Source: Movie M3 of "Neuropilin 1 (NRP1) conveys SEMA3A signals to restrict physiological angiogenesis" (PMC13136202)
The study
The authors use zebrafish embryos with reduced or absent Nrp1a and Nrp1b, the two fish versions of the receptor neuropilin 1, together with cultured human endothelial cells, to test what this receptor does in vessel patterning.

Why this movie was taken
It belongs to a time-lapse analysis of endothelial cells in the intersomitic vessels (ISVs) of the trunk, comparing control and nrp1a;nrp1b double mutant embryos. File order and text suggest this is the control embryo, but no label in the frames confirms the genotype. The line is Tg(kdrl:mCherry);Tg(fli1a:nEGFP): red marks the vessel endothelium, green marks endothelial nuclei. Single panel; the related figure uses maximum-intensity projections of confocal z stacks. Filming starts at about 26 hours post fertilisation; the printed clock (h:min:s) runs from 0:00:00 to 14:08:22 over 80 frames, roughly 11 min apart. Scale bar 20 µm.

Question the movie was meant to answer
How do the ISVs and the endothelial cells in them behave over this period, including any cell divisions and any cells entering from the dorsal aorta or posterior cardinal vein?

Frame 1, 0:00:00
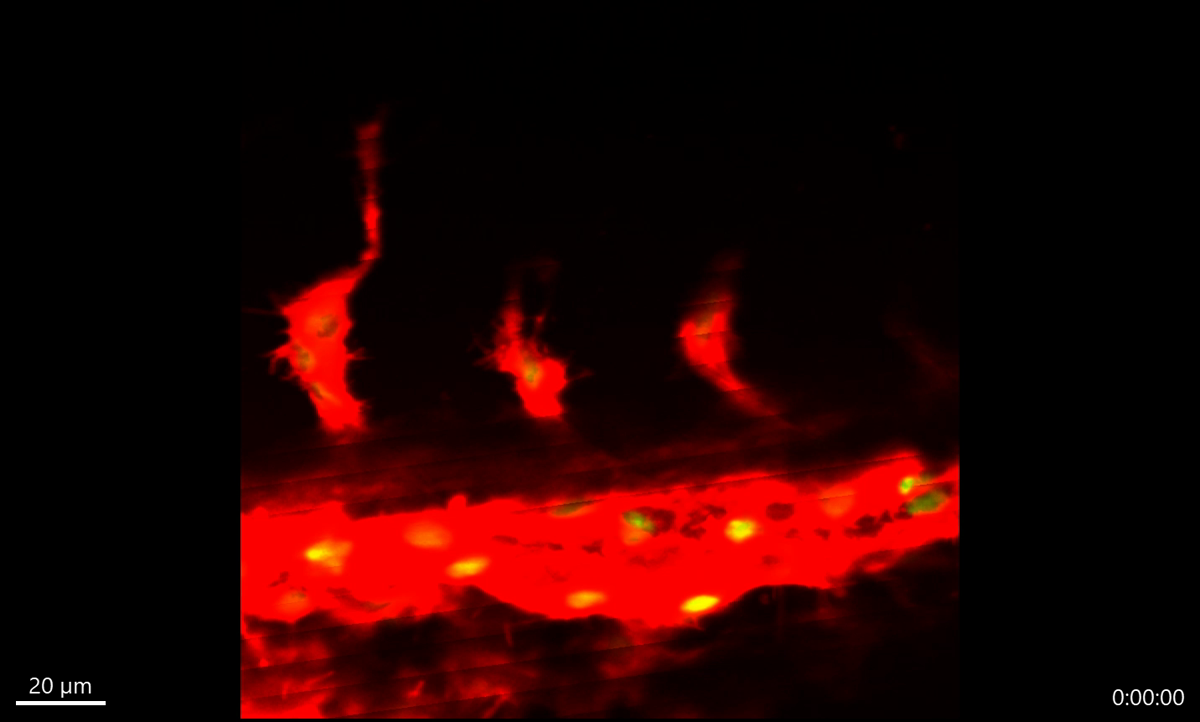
The trunk vasculature is at the sprouting stage, with endothelial cells building intersomitic vessels along the somite boundaries. In zebrafish, the first ISVs arise from the dorsal aorta: VEGF draws out tip cells, Notch signalling restrains their neighbours as stalk cells, and the sprouts climb dorsally, then join as the dorsal longitudinal anastomotic vessel. Later, sprouts from the posterior cardinal vein convert some ISVs into veins. Neuropilin 1 can bind both VEGF and SEMA3A, so it could tune both the drive to advance and the repulsion that confines sprouts. This embryo, probably the control, should show how many cells enter each ISV, from which vessel, and how often they divide.

At this point the ISVs are incomplete and at unequal stages. The most advanced sprout has a broad body with at least two nuclei and sends a slender process dorsally. Its neighbour is shorter, and both bristle with filopodia, as expected of cells probing for guidance cues. A third is a compact, curved sprout; a fourth is barely detectable. No dorsal anastomosis is visible. Kdrl:mCherry is so strong in the axial vessel that aorta and vein cannot be separated confidently, and the dim gap beneath the sprouts may hide thin connections rather than mark true detachment.

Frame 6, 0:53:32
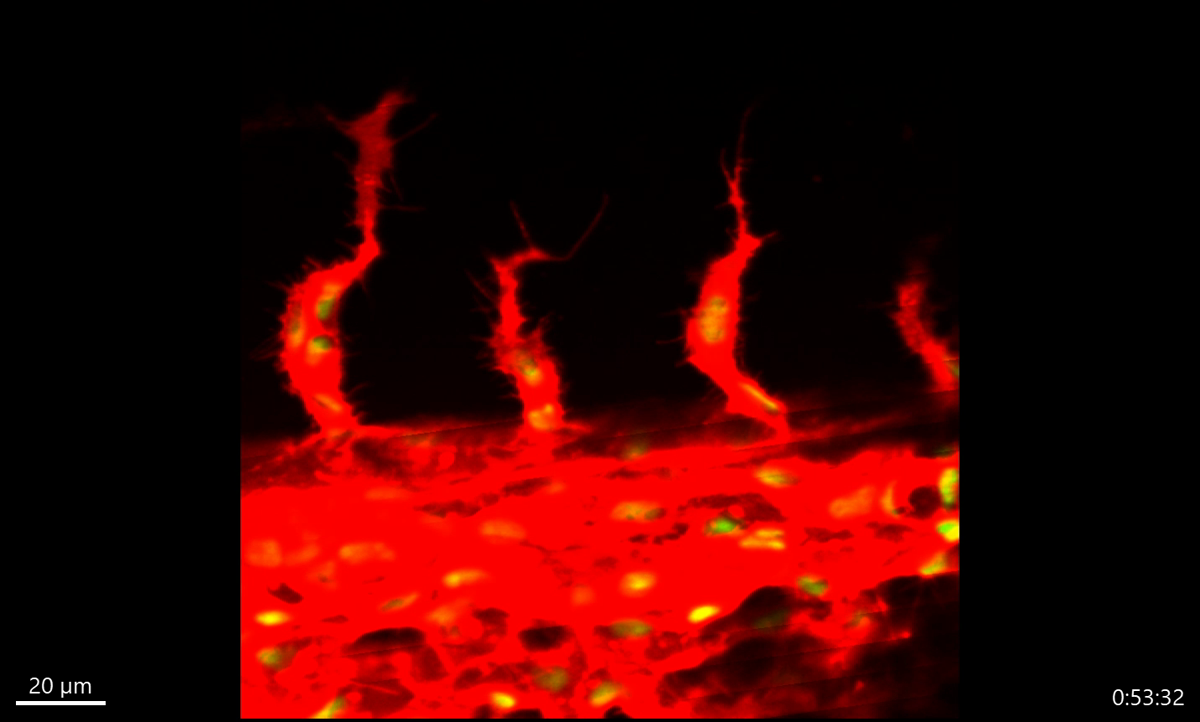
The sprouts are still advancing by exploratory protrusion, with the leading cells sending processes dorsally while their nuclei stay lower in the stalk. The third sprout shows this best: from about 0:32 it pushes a thin, filopodia-tipped process well ahead of its nucleus. The most advanced sprout gains little height, but its tip widens and sends filopodia to both sides, perhaps preparing to branch toward its neighbours. The second sprout's long filopodia arch dorsally at 0:21-0:32, then become shorter. Such turnover fits actin-driven sampling of cues such as VEGF and semaphorins, though this movie does not show the signals.

The most advanced sprout has probably just divided. At 0:00 nuclear GFP is spread hazily through its upper body; by 0:10 two dim, rounded bodies lie there, and they sharpen and brighten until about 0:42, as reforming daughter nuclei do, leaving four nuclei in this sprout. Metaphase itself was not caught.

A basal nucleus becomes visible in the second and third sprouts, possibly a stalk cell entering from the axial vessel. However, the axial vessels and underlying plexus also become much more visible, so a shift in imaged depth could have revealed cells already there. The bases now nearly meet the axial vessel, supporting hidden connections.

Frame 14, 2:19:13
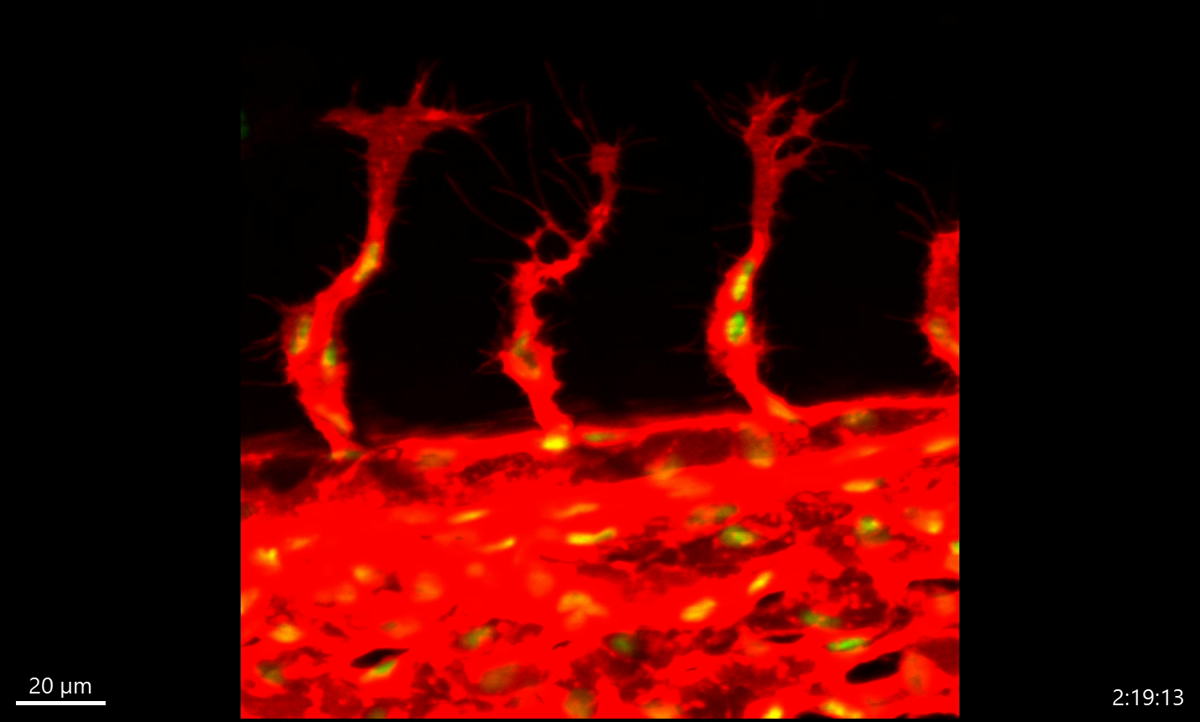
The third sprout now adds a cell by dividing while still growing. At 0:53 its body holds one large nucleus; at 1:04 the nuclear GFP is spread through a swollen cell, as when the nuclear envelope breaks down in mitosis, and by 1:25 two nuclei lie stacked along the sprout. The upper daughter then elongates dorsally while the lower stays rounder. The tip keeps its filopodia and climbs to nearly the first sprout's height before branching, so division did not halt its advance.

The first sprout has nearly stopped climbing and spreads a T-shaped front both ways, probably the start of the dorsal anastomosis, while one nucleus moves up into its neck. The second sprout recovers from its delay, extending a branched, looped process dorsally. No lasting contact between neighbours is clear.

The sprouts now join a continuous line, probably the aortic roof, so the earlier gap was not detachment. The second and third sprouts' basal nuclei remain near it, giving no clear evidence of new entry.

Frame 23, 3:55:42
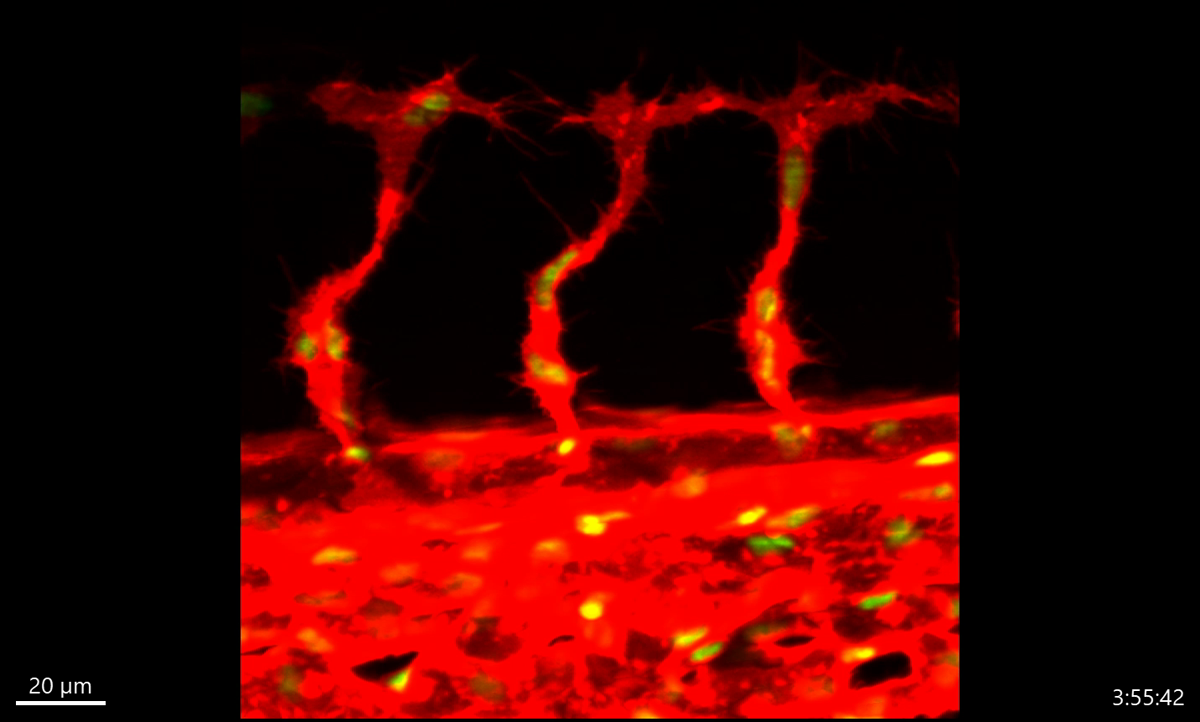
The sprouts now shift from climbing to joining, while cells move up behind their tips. The second sprout catches up and spreads sideways. Between about 3:12 and 3:23 its branch meets one from the third sprout, and this bridge persists and thickens, forming the first segment of the dorsal anastomosis. Junctions probably stabilise the contact, but neither they nor a lumen can be seen. The first and second sprouts still touch only through filopodia, if at all.

The leading nuclei follow late: the first sprout's reaches the T-shaped front, and the third's upper daughter climbs to just below it while its sister stays in the stalk.

The second sprout gains a cell from the aorta. At 2:40 its basal nuclear signal lies within the aortic wall, about 6 µm below the roof; at 2:51 it stretches across the roof, and by 3:12 one nucleus is in the stalk while another stays at the junction. The GFP never disperses, and this signal was two-lobed earlier, so two overlapping cells parting is likelier than a division. The third sprout's basal nucleus also climbs into the lower stalk by 3:55, but it had lain in the sprout's oblique foot since the first half hour, so aortic origin is probable rather than seen. No new division is clear.

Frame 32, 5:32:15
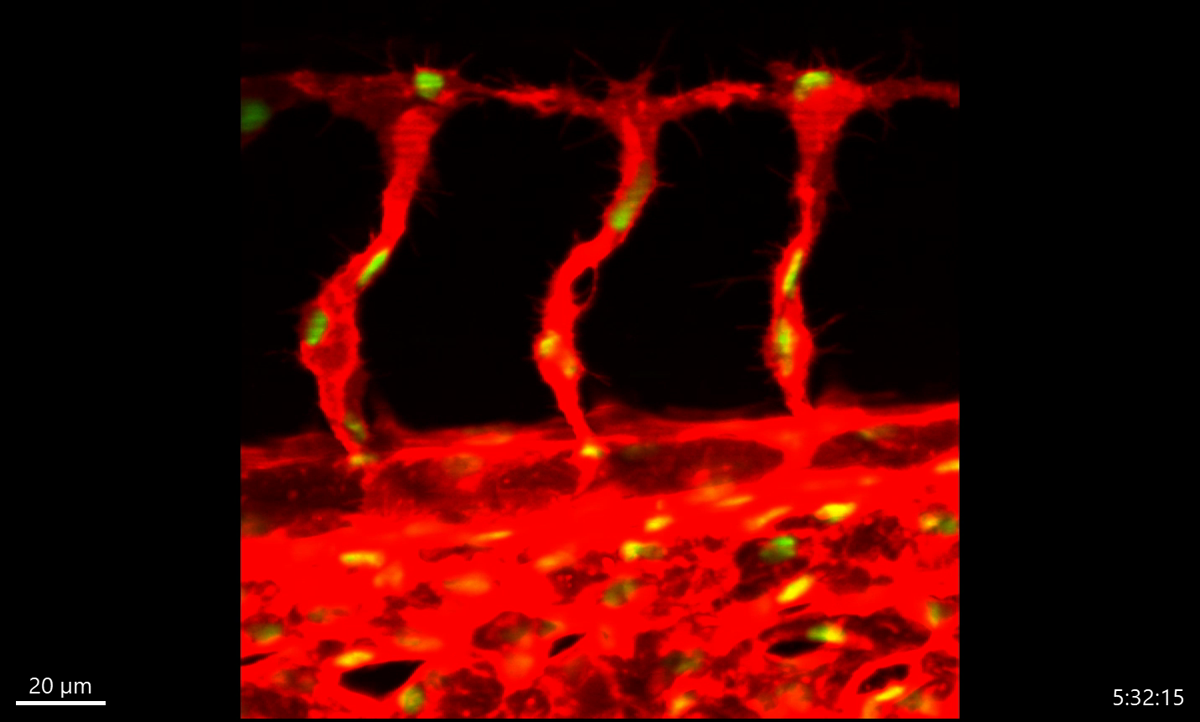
The ISVs now link into a continuous dorsal vessel, while their cells spread along the stalks. Strands bridge the first and second sprouts by about 4:17, and the link persists and thickens, so the forming anastomosis spans all three ISVs. Filopodia still crowd its dorsal edge but become sparser on some stalks, perhaps because contact and Notch signalling dampen protrusion.

The third sprout's upper daughter reaches the dorsal junction by 4:17 and stays there; its sister climbs more slowly, separating from the nucleus below. The second sprout's leading nucleus also ascends but has not reached the junction. In the first sprout, one of two side-by-side nuclei moves up, probably by the cells sliding past each other. Migration thus redistributes existing cells.

The second sprout's lower nuclear signal resolves into two bodies, but without visible mitosis this could be overlapping nuclei separating. The third sprout's junctional nucleus fades from view without adding a stalk nucleus, so it is not evidence of entry. No lumen is resolved.

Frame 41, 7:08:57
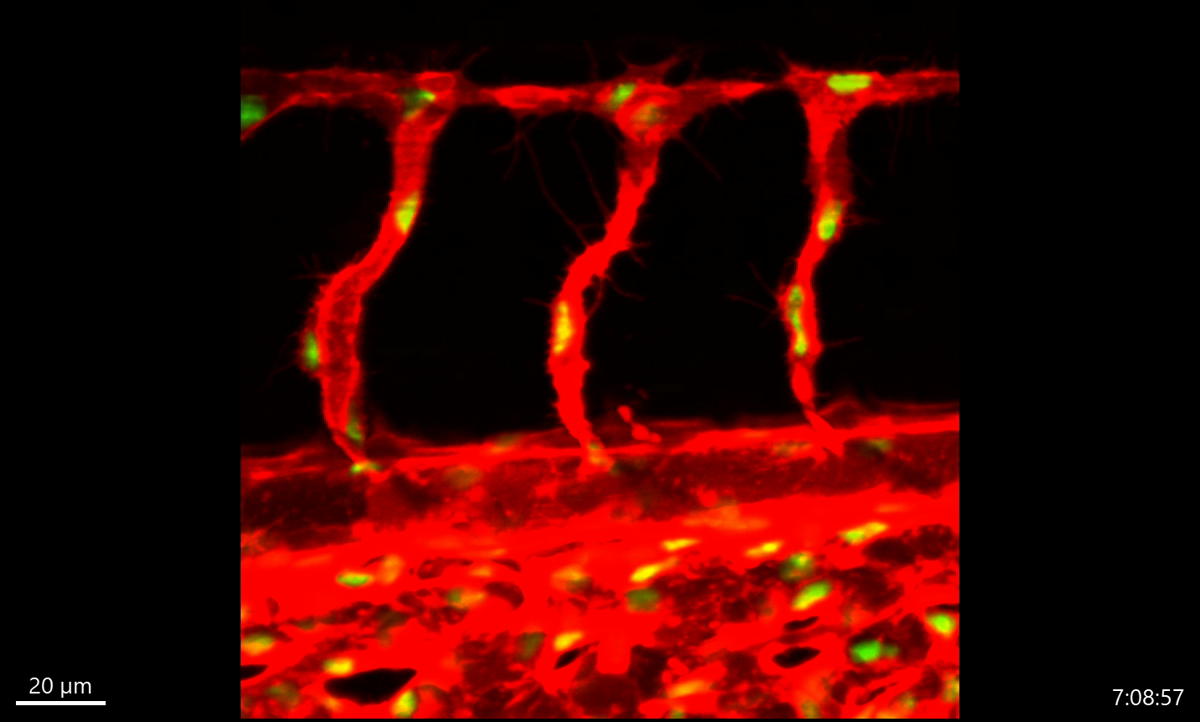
The second ISV now gains a cell at its dorsal junction by division. Its leading nucleus climbs into the junction by about 6:04. By 6:15 the cell has rounded into a swollen body and its nuclear GFP has dispersed, as in mitosis; by 6:25 two dim bodies lie there, and they sharpen into separate nuclei by about 6:58-7:08. The anastomosis stays connected throughout, so a dividing cell need not abandon its contacts, and its daughters can supply the new dorsal vessel.

The first ISV is probably opening a lumen: its lower stalk now has a paler core between brighter walls, with a nucleus pressed to one side. Without a flow marker, perfusion is unproven.

Stalk cells keep spreading upward, as a nucleus climbs in the first ISV and the third's lower daughter moves away from the nucleus below. The second ISV's two lower nuclear bodies now appear as one elongated signal, arguing against division there; its side loop has narrowed.

Basal nuclei stay near the aortic roof, so no new entry is clear. The rounded mCherry fragments beside it lack an evident nucleus.

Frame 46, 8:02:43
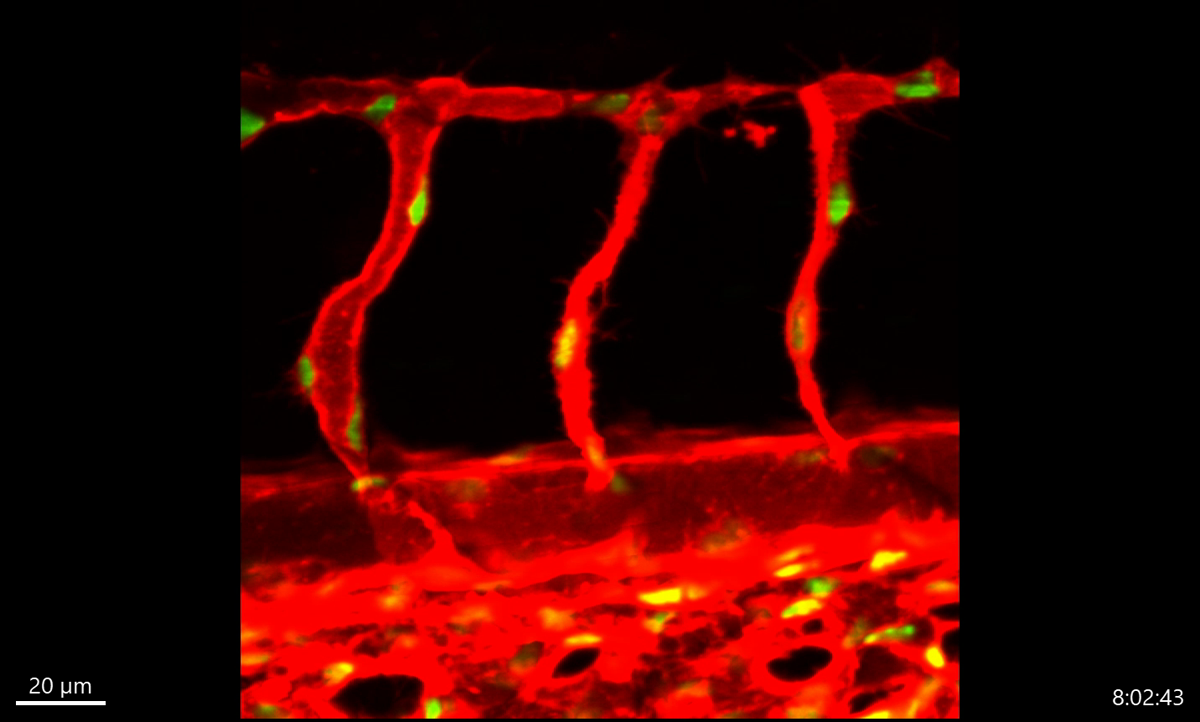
The vein now sends out what is probably a secondary sprout. From about 7:41 a process grows dorsally from the posterior cardinal vein across the aorta, and by 8:02 its branched tip lies close to the first ISV's base. In zebrafish such sprouts may convert an ISV into a vein or form lymphatic precursors. No connection or nucleus entering the first ISV is visible yet.

At the second ISV, an aortic cell is probably starting to enter: from about 7:19 a thin nucleus stretches across the aortic roof into the foot, and by 8:02 a second nucleus is distinct below it.

The first ISV's paler core now extends into its neck between distinct walls, strengthening the case for a lumen. The second and third stay narrower, without a clear lumen.

In the third ISV, the lower stalk cell, the one that climbed from the foot, has probably entered mitosis: its nucleus shortens, then at 8:02 its GFP dims and spreads within a swollen body. Daughters are not yet visible. The first and third ISVs' dorsal nuclei move along the anastomosis, distributing cells into it.

The mCherry fragments change shape and travel from the aortic roof to beneath the anastomosis, perhaps as debris inside an unlabelled macrophage.

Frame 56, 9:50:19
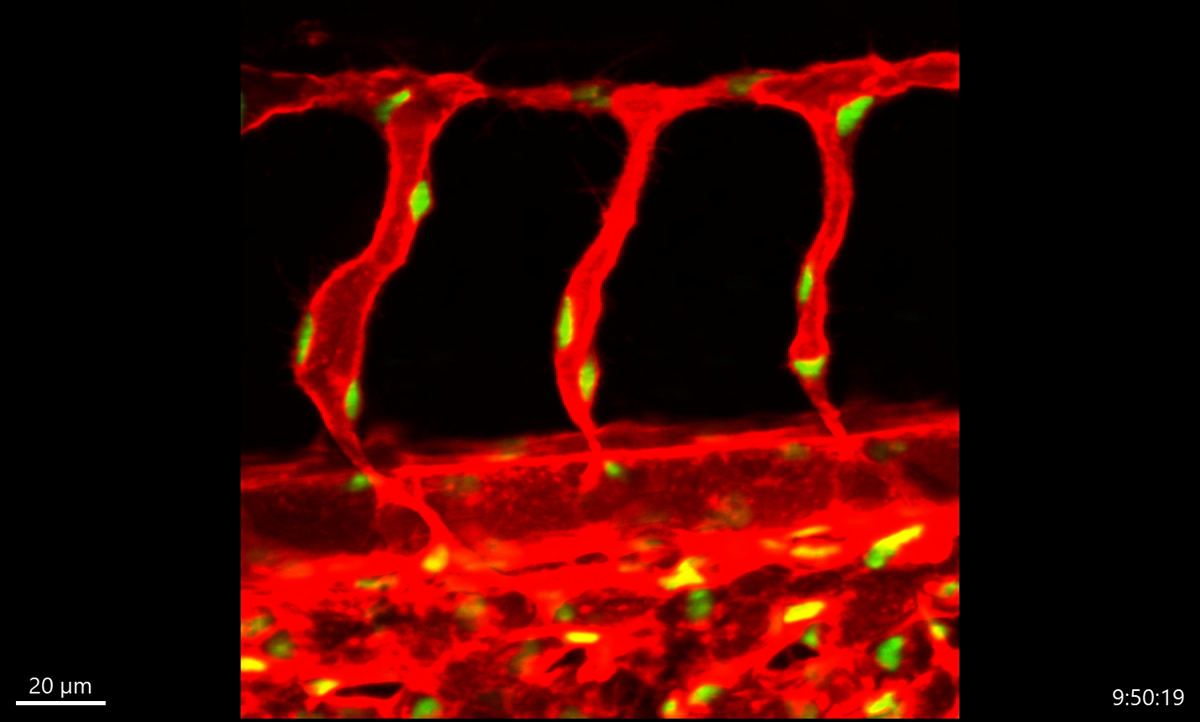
The ISVs now gain cells by both division and entry. The third ISV's lower stalk cell completes the suspected mitosis: two dim daughter nuclei are apparent by 8:24 and clearly separate by 8:56. The upper elongates, while the lower becomes cup-shaped beneath a paler core, as if capping a lumen opening above it; the stalk below stays narrow. In the second ISV, a nucleus climbs from the base into the lower stalk by about 8:35 while another stays at the aortic junction, good evidence of entry from the aorta without division.

Existing cells keep spreading: the third ISV's upper nucleus reaches the dorsal junction, and the second's two dorsal daughters probably move apart along the anastomosis, where paler cores suggest lumens.

The venous sprout thickens and by 9:50 appears joined to the first ISV's base, a possible step toward venous conversion. A nucleus sits at its venous foot, but none visibly enters the ISV. Overlap in projection could mimic the join, and flow is unknown.

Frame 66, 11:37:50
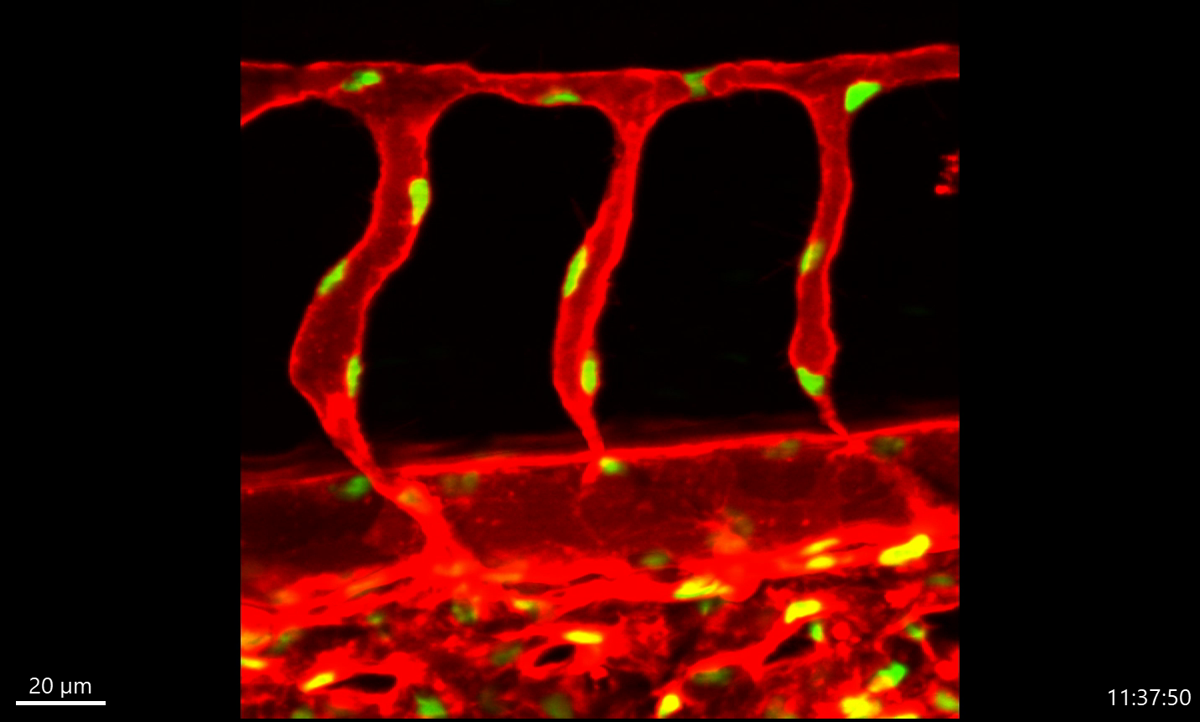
A venous endothelial cell is now moving toward the first ISV, strengthening the case that the venous sprout really joins it. By 10:11 the sprout forms one continuous path with the ISV base and then thickens. The nucleus at its venous foot lingers there until about 11:16, then climbs roughly 12 µm into the connector within one 11-minute interval and at 11:37 lies dimly near the aortic roof. It has not clearly entered the stalk; brighter mCherry just above may be its leading edge. Whether the aortic link persists is unclear.

A second, thinner process now runs from the vein toward the third ISV's base, visible from about 10:44, perhaps another secondary sprout.

Lumens are probably extending: the anastomosis has smoother walls, a paler core and few filopodia. Between the second and third ISVs, however, a second-ISV daughter nucleus spans the vessel's full width, and the paler cores end on either side of it, as if one cell still separates two lumen segments. That daughter has drifted back toward its ISV, from about 26 to 17 µm; its sister also returned until about 10:33, then left along the anastomosis toward the first ISV. The third ISV's core widens above its cup-shaped nucleus, while its foot stays narrow. Stalk nuclei climb in all three ISVs, without clear division.

